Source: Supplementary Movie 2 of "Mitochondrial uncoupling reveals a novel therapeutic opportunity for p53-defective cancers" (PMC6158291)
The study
The authors study how niclosamide, an approved anti-tapeworm drug, acts on human and mouse cells with and without working p53. Part of the work uses live imaging to look at calcium inside HCT116 human colon cancer cells.

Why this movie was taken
It belongs to a set comparing niclosamide, a niclosamide analog (phenolic hydroxyl replaced by methyl), FCCP and DMSO solvent. The supplement lists this one as the analog on HCT116 p53-/- cells. No label in the frames names the compound or genotype, and the main text groups the movies differently from the list, so both are somewhat unsure. Cells were loaded with Fluo-4 AM (green, brighter when intracellular calcium rises) for 30 min. The methods say the compound was added 1 min after imaging began. One panel, widefield microscope with FITC filter, 37 °C. The printed clock runs 00:00 to 10:00, probably min:s; the methods give one image every 10 s, but the file has more distinct frames than that implies. Scale bar 20 µm.

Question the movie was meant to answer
Does Fluo-4 brightness in these cells change or stay the same over the recording, and if it changes, when and in which cells?

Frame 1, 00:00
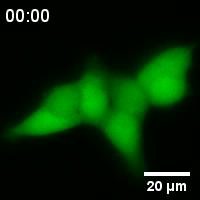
A small island of HCT116 colon cancer cells, about six in contact with one another, is at rest before any compound is due. These epithelial cells normally hold cytosolic calcium near 100 nM, far below the level outside: pumps in the plasma membrane expel it, SERCA loads it into the ER, and mitochondria take it up using the voltage across their inner membrane. A protonophore such as FCCP collapses that voltage, so mitochondria can release calcium and, as ATP falls, the pumps may falter. Niclosamide can carry protons by virtue of its weakly acidic phenolic hydroxyl; the analog, probably the compound used here, has lost that group and should uncouple poorly. The experiment therefore probes whether calcium rises without that chemistry.

Esterases inside the cells have trapped Fluo-4, which fills the cell bodies diffusely and extends into tapered ends that suggest attached, spread cells. The cell at the far end of the island, the central oval cell and the large body at the opposite end (possibly two overlapping cells) are brightest, while two cells between them are dimmer. Because Fluo-4 is not ratiometric, these differences could reflect dye loading or cell thickness as easily as calcium. Each cell must therefore be judged against its own baseline, and one frame cannot show whether calcium is steady.

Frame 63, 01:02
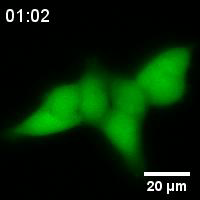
The cells are not holding a fixed calcium level even before the compound, due at about one minute, could have acted. Over this minute the central oval cell loses about 15% of its Fluo-4 signal, fastest in the first 12 seconds, while its neighbour on the side toward the tapered end cell gains about as much, steadily. The lower part of the large body falls as far as the central cell, while its upper part gains slightly. The end cell, the lower tapered cell and the dim cell stay close to baseline.

Neighbours moving in opposite directions argue against bleaching or lamp drift as the sole cause. Opposite trends within the large body also suggest that its two parts are separate cells. Probably the central cell and the lower part are clearing an earlier calcium rise through SERCA and plasma-membrane pumps, while the neighbour slowly gains calcium from stores or entry. Small changes in cell height could contribute, since outlines barely move but widefield signal depends on thickness. My earlier "at rest" was too strong: these cells drift individually, so a compound effect must exceed this variation.

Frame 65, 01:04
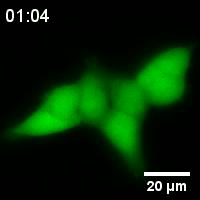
Nearly the whole island steps up in Fluo-4 signal within about two seconds, just when the compound is due, and a brief shared calcium pulse is at least as likely as an optical change. The end cell, its neighbour, the lower tapered cell and the lower part of the large body gain about 10%, the upper part and the dim cell somewhat less, and the central oval cell least, about 5%.

Fluid probably arrived just beforehand: the faint glow in the surrounding medium and at the island's margins has already dropped, and cell borders are sharper, including a crease across the large body that supports two overlapping cells. A focus shift is therefore likely, and it could concentrate the same dye signal. Refocusing alone, however, should take light from the blurred margins as the interiors brighten, and here the margins brighten as well. Mechanical disturbance by the added liquid, or the compound itself, could open calcium entry or trigger release in all the cells at once, which would explain why no wave or leading cell is visible. Fluo-4 intensity alone cannot settle it; a rise that continues or diverges between cells would favour calcium.

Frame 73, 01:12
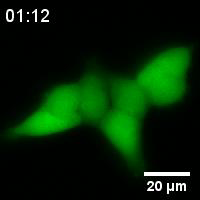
The island is not building a calcium rise in the first seconds after the compound was due. The shared step decays over these eight seconds, by different amounts in each cell. The central oval cell loses most, more than a fifth of its Fluo-4 signal, and is now dimmer than the dim cell beside it and well below its level before the step. The end cell's neighbour and the lower part of the large body lose about 13%, the dim cell about 10%, and the upper part of the large body and the lower tapered cell about 7%. The end cell loses least and stays slightly above its pre-step level, while most others are back near theirs.

SERCA and plasma-membrane pumps can lower cytosolic calcium within seconds, so a brief calcium pulse followed by clearance fits this time course. The central cell, already losing signal before the addition, is probably clearing calcium fastest. Focus relaxing back fits less well, because borders stay sharper than before the addition while interiors dim, though the crease in the large body softens. Nothing yet resembles sustained release, but it is only seconds after the planned addition.

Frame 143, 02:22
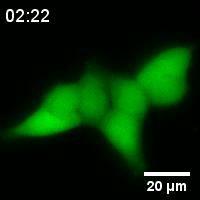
A slow, shared rise in Fluo-4 signal has begun, more than a minute after the compound was due, with individual fluctuations on top of it. The central oval cell stops dimming by about 01:16, regains signal until about 02:00, then slips back partway by 02:22. From about 01:40 the end cell, the lower tapered cell and the large body brighten gradually. The dim cell follows more steeply, mostly after 02:00, and gains about a fifth. The end cell's neighbour peaks at about 02:00, dips, and is climbing again at 02:22. Every cell is now above its level at 01:12, and all but the central cell and the lower part of the large body are above their average before the addition.

A modest imbalance shared by the cells, such as added calcium entry or weaker pumping, would lift them together, while brief ER release or entry countered by SERCA and plasma-membrane pumps would give the separate peaks; both sources are guesses. Dye still being freed from its ester could raise all the cells too. Sharpness hardly changes, so focus is a weaker explanation. The rise starts more than half a minute after the planned addition, so the compound is one possible cause, not a demonstrated one.

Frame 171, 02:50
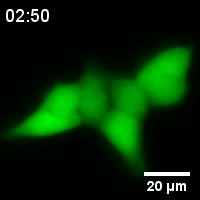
The island's slow Fluo-4 rise continues, and the end cell's neighbour adds the clearest rise of its own. Its signal climbs by about a fifth through the whole cell body, mostly between 02:22 and 02:36, then stays high. The lower tapered cell gains about 12%, most steeply after 02:40, and the upper and lower parts of the large body and the end cell gain 7 to 9% more gradually. The central oval cell creeps up slightly. Only the dim cell falls, by a few per cent, and it keeps most of its recent gain.

A rise over about fifteen seconds that then holds suggests that ER release or calcium entry is temporarily outpacing the pumps in the neighbour; which source is a guess. The neighbour and the end cell brighten almost together, so a signal may have passed between them through gap junctions or released ATP, but a common cue would look the same. The unequal sizes and the dim cell's dip make focus or lamp drift insufficient, although neither they nor continuing dye hydrolysis can be excluded from the shared part. Since cells also fluctuated before the planned addition, a compound effect remains possible but unproven.

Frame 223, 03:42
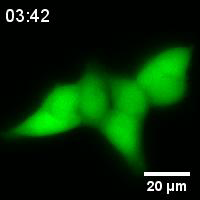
The shared rise now includes the island's middle, where the central oval cell and the dim cell show the largest gains. Both increase their Fluo-4 signal by about 17%; the dim cell climbs through most of the interval, while the central cell rises mostly after about 03:16. The central cell thereby regains slightly more than its average before the addition. The end cell's neighbour dips by about 03:08, then climbs again to just above its earlier peak, so its rise was less of a plateau than I suggested. The end cell gains gradually, the upper part of the large body gains about 8% and its lower part less. Only the lower tapered cell stays level.

The neighbour's dip and recovery suggest that its pumps can still lower calcium before release or entry takes over again. The middle cells' similar gains could reflect coupling between them or simply a common drift. Signal in nearly every cell is drifting upward together, which fits a modest calcium load, dye maturation or an optical change, though the level lower tapered cell fits a purely optical cause poorly. More than two minutes after the planned addition, this slow rise does not resemble an abrupt calcium discharge.

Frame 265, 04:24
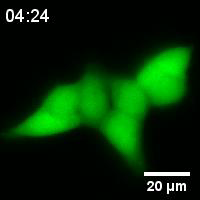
Calcium activity shifts to the opposite side of the island, where the large body shows the clearest gain. Its upper part, beside the crease, brightens first, from the region nearest the dim cell and then toward its tip, gaining about 13% from 03:42. The lower part stays level until about 04:04 and has gained about 11% by 04:24. That lag suggests two adjoining cells, with release or entry outpacing the pumps earlier in one; greater thickness could exaggerate the difference.

The end cell's neighbour gives up about a tenth of its Fluo-4 signal, mostly before about 04:00, and the end cell loses somewhat less, probably because SERCA and plasma-membrane pumps are catching up. The central oval cell peaks near 04:10, then falls back, while the dim cell gains slightly and the lower tapered cell stays level.

Opposite trends argue against a uniform lamp or bleaching change, though tilt or uneven focus could contribute. More than three minutes after the planned addition, every cell stands near or above its pre-addition average, most by 20 to 40%. The slow rise has therefore been retained, with local fluctuations above it and no abrupt discharge.

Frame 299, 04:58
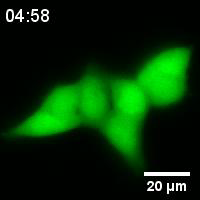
The dim cell beside the large body now produces the clearest single-cell calcium rise so far, about a quarter above its level at 04:24. The small gain I noted at 04:24 was probably its foot: Fluo-4 signal creeps up until about 04:32, climbs fastest over the next fourteen seconds or so, and stays high through 04:58, so "dim" no longer fits. A slow approach followed by a steeper climb would suit ER release reinforced by calcium acting on IP3 receptors, though entry cannot be excluded. The signal is strongest in the rounded part of the cell, perhaps its nucleus or just its thickest region.

The central oval cell on its other side begins to brighten about ten seconds later and gains some 15%, across its whole width, returning above its level at the start. That delay would suit a signal passed through gap junctions or released ATP, but two independent rises fit too. The lower tapered cell fades slightly while touching the rising cell, so a shared focus or lamp change cannot explain the rise, and coupling, if present, is selective. The lower part of the large body gains further while its upper part shows no net rise; the end cell and its neighbour change little. Nearly four minutes after the planned addition, this is a strong local rise on an island that is already brighter overall.

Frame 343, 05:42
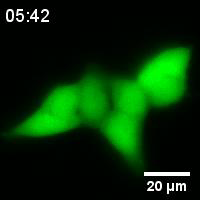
The formerly dim cell is ending its calcium rise, showing that its clearance machinery still works. Its Fluo-4 signal stays high until about 05:12, drops fastest near 05:16, then declines more slowly through 05:42, when it is still somewhat above its level at 04:24. An elevated phase of roughly half a minute suggests that release or entry has subsided and SERCA and plasma-membrane pumps are catching up, perhaps as IP3 receptors inactivated. The rounded region remains its brightest part after the fall, so thickness or nuclear dye probably contributes to that pattern.

The central oval cell fades alongside it, as it had risen shortly after it, which strengthens the case that these two respond to each other or to a common cue. As they fall, the lower tapered cell brightens, mostly between about 05:04 and 05:20, and the large body strengthens above its crease but not below. A delayed signal passed by gap junctions or ATP is possible, but independent timing fits equally well. The end cell weakens slightly, and its neighbour gains a little. These opposite changes again exclude a purely shared focus or lamp effect. More than four minutes after the planned addition, the large calcium rise in this cell is largely reversible, while most of the island stays brighter than before the addition.

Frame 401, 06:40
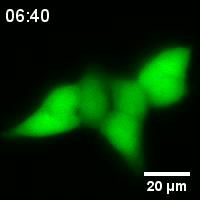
Calcium activity is moving back to the end cell and its neighbour, which now rise together. The end cell climbs most clearly after about 06:12, peaks near 06:28 and slips slightly; its neighbour climbs in steps and is still near its highest at 06:40. Release or entry is probably outpacing their pumps. The shared timing could reflect gap-junction coupling or released ATP, but a common cue would look the same.

In the large body, the part above the crease stays at its peak until about 06:00 and fades by about 06:15. The part below dips near 06:05 and then strengthens slightly, leaving the two closer in brightness. The upper part also led at 04:24, which strengthens the case for two adjoining cells with separate calcium control. The upper cell's true peak is probably hidden, because its brightest area reaches the display limit.

The formerly dim cell loses a further seventh of its signal, the central oval cell fades until about 06:00 and then holds, and the lower tapered cell peaks near 06:18 before giving up its gain. With cells falling beside others that rise, focus or lamp drift alone fits poorly. More than five minutes after the planned addition, no abrupt island-wide discharge has appeared, but every cell except the central one remains well above its earlier baseline.

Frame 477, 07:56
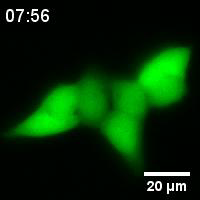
The two parts of the large body now control calcium in opposite directions, the strongest evidence yet that they are separate cells. The part below the crease first rises to its own peak at about 07:18, when the two are nearly equal. The part above then gains Fluo-4 signal, most clearly from 07:32 onward, while the part below loses about a sixth of its signal, so by 07:56 the contrast is sharp along their boundary. Probably ER release or calcium entry is outpacing the pumps in the upper cell while SERCA and plasma-membrane pumps clear the lower one. If gap junctions couple the two, they are not equalising calcium at this moment, although a delayed signal between them is not excluded.

The end cell and its neighbour dip together by about 07:10; the end cell then recovers fully and the neighbour mostly, so their joint rise was another fluctuation. The central oval cell, the formerly dim cell and the lower tapered cell change little. Some borders soften late, so focus may contribute, but it would not readily produce opposite trends in touching cells. Nearly seven minutes after the planned addition, these fluctuations are local and reversible, riding on a level that most cells gained earlier and have kept.

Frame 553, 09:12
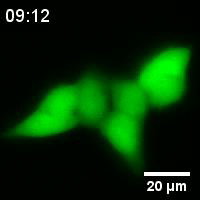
The lower cell of the large body regains part of its calcium signal while the upper one stays high, so the two have now alternated several times. Its Fluo-4 signal climbs about 13% between 07:56 and about 08:26, then fluctuates and ends only slightly above its starting level, still dimmer than the upper cell. Rises above the crease have repeatedly been followed by rises below it, but the lower cell's peak at 07:18 likewise came before the last upper rise, so neither can be called the leader. Delayed signalling through gap junctions or released ATP could produce such alternation, with ER release or entry in the responding cell, and so could two independent rhythms. The upper cell is partly at the display limit, so its own peaks may be flattened.

The end cell fades meanwhile, mainly before 08:34, and stays lower, so its clearance by SERCA and plasma-membrane pumps probably still works. Its neighbour dips and recovers. The central oval cell gains about a tenth, the formerly dim cell a little, and the lower tapered cell brightens late, after about 08:56; focus may add to these late gains. About eight minutes after the planned addition there is still no abrupt discharge, but all cells except the central one remain about 20 to 50% above their average before the addition.

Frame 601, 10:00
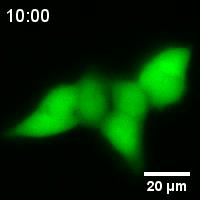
The island ends the recording with most of its cells still brighter than before the planned addition, although no abrupt, shared discharge has occurred. Averaged against their first minute, the end cell and the lower part of the large body remain just under 20% higher. The neighbour, the lower tapered cell and the formerly dim cell are about 30 to 40% higher, and the upper part of the large body is higher still. Only the central oval cell has returned to about its starting range. The cells also keep adjusting separately: the upper part of the large body stays high until about 09:36, then fades, the part below dips by about 09:20 and changes little afterwards, and the end cell's neighbour rises until about 09:28 and then slips back.

SERCA and plasma-membrane pumps are probably overtaking release or entry in the upper cell, although part of it is near the display limit, hiding its true peak. Individual fluctuations are reversible, but the slow gain beneath them has lasted for minutes. A modest calcium load, continuing release of free dye from its ester, or an optical change could hold it up. The absence of a burst fits an analog unable to collapse the mitochondrial voltage, but this movie measures neither voltage nor pH.

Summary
HCT116 cells keep cytosolic calcium low by balancing ER release and entry against SERCA, plasma-membrane pumps and mitochondrial uptake; Fluo-4 reports the balance. This island has probably seven cells, counting the large body as two. Calcium already fluctuated before the planned addition: by 01:02 the central oval cell and the lower part of the large body had dimmed by about 15% while the neighbour brightened as much. Fluid probably arrived at about 01:02; all cells then stepped up 5 to 11% at 01:04 and lost most of it by 01:12, a brief calcium pulse or a focus effect, probably some of both. From about 01:40 a slow rise spread through every cell, lifting the island about 30% above its first-minute average by 05:00 and leaving it about 20% above at 10:00. Separate fluctuations rode on it: the neighbour (02:22 to 02:36), the large body (03:42 to 04:36), the formerly dim cell (04:32 to 05:16, then recovery) with the central cell about ten seconds behind, the end cell (06:28), and alternating rises in the two parts of the large body (from about 05:04 to 08:26).

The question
Fluo-4 brightness changes. Over the last ten seconds six of the seven cells are 17 to 45% above their first-minute average; the central oval cell is the exception, falling to about three quarters of that average by 01:20, exceeding it at 05:00 and ending about where it began. The largest single change is the formerly dim cell, about 75% above its average at 05:00. No abrupt, large burst follows the planned addition. In the companion FCCP recording of p53-/- cells, every measured cell brightens from about 01:02 to 1.9 to 2.7 times baseline within about half a minute and falls again; in the niclosamide recording both measured regions reach about 1.8 to 2.3 times baseline near 03:10. The DMSO recording of p53-/- cells shows no sustained common rise, but one cell flares to 1.8 times baseline, so solitary rises need no compound. The answer is therefore: no burst, but not an unchanged signal. Whether the slow gain is calcium stays open, because Fluo-4 is not ratiometric and part of the upper cell is saturated on the display from about 04:45. One field per condition cannot attribute the gain to the analog.

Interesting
First, the slow shared rise is sustained. It could reflect a modest calcium load from entry or weaker pumping that does not need uncoupling, or dye maturation or optics. The analog recording of p53+/+ cells also drifts up by about 20% on average, the DMSO recording of p53-/- cells does not, but one cell in the DMSO recording of p53+/+ cells does. Confidence is high for the rise, low for its cause; test with replicate DMSO fields, calcium-free medium, a calcium-insensitive co-dye and simultaneous mitochondrial-voltage imaging. Other work reports that replacing niclosamide's hydroxyl with a methoxy group abolishes uncoupling (PMC8508655), and that FCCP raises Fluo-4 calcium in heart cells even with ER stores empty (PMC3857829), which fits the absence of a burst here.

Second, the central oval cell follows the formerly dim cell by about ten seconds, rising and falling with it near 05:00. Coupling by gap junctions or released ATP could explain this, as could a common cue. Confidence is moderate for the timing, low for communication; test with gap-junction block, apyrase and longer recordings.

Third, the two parts of the large body alternate, which supports two cells. Upper rises precede lower ones, but the reverse order fits the timing at least as well, so no leader can be named. Confidence is high for separate behaviour, low for signalling between them; test with membrane labelling and unsaturated imaging.

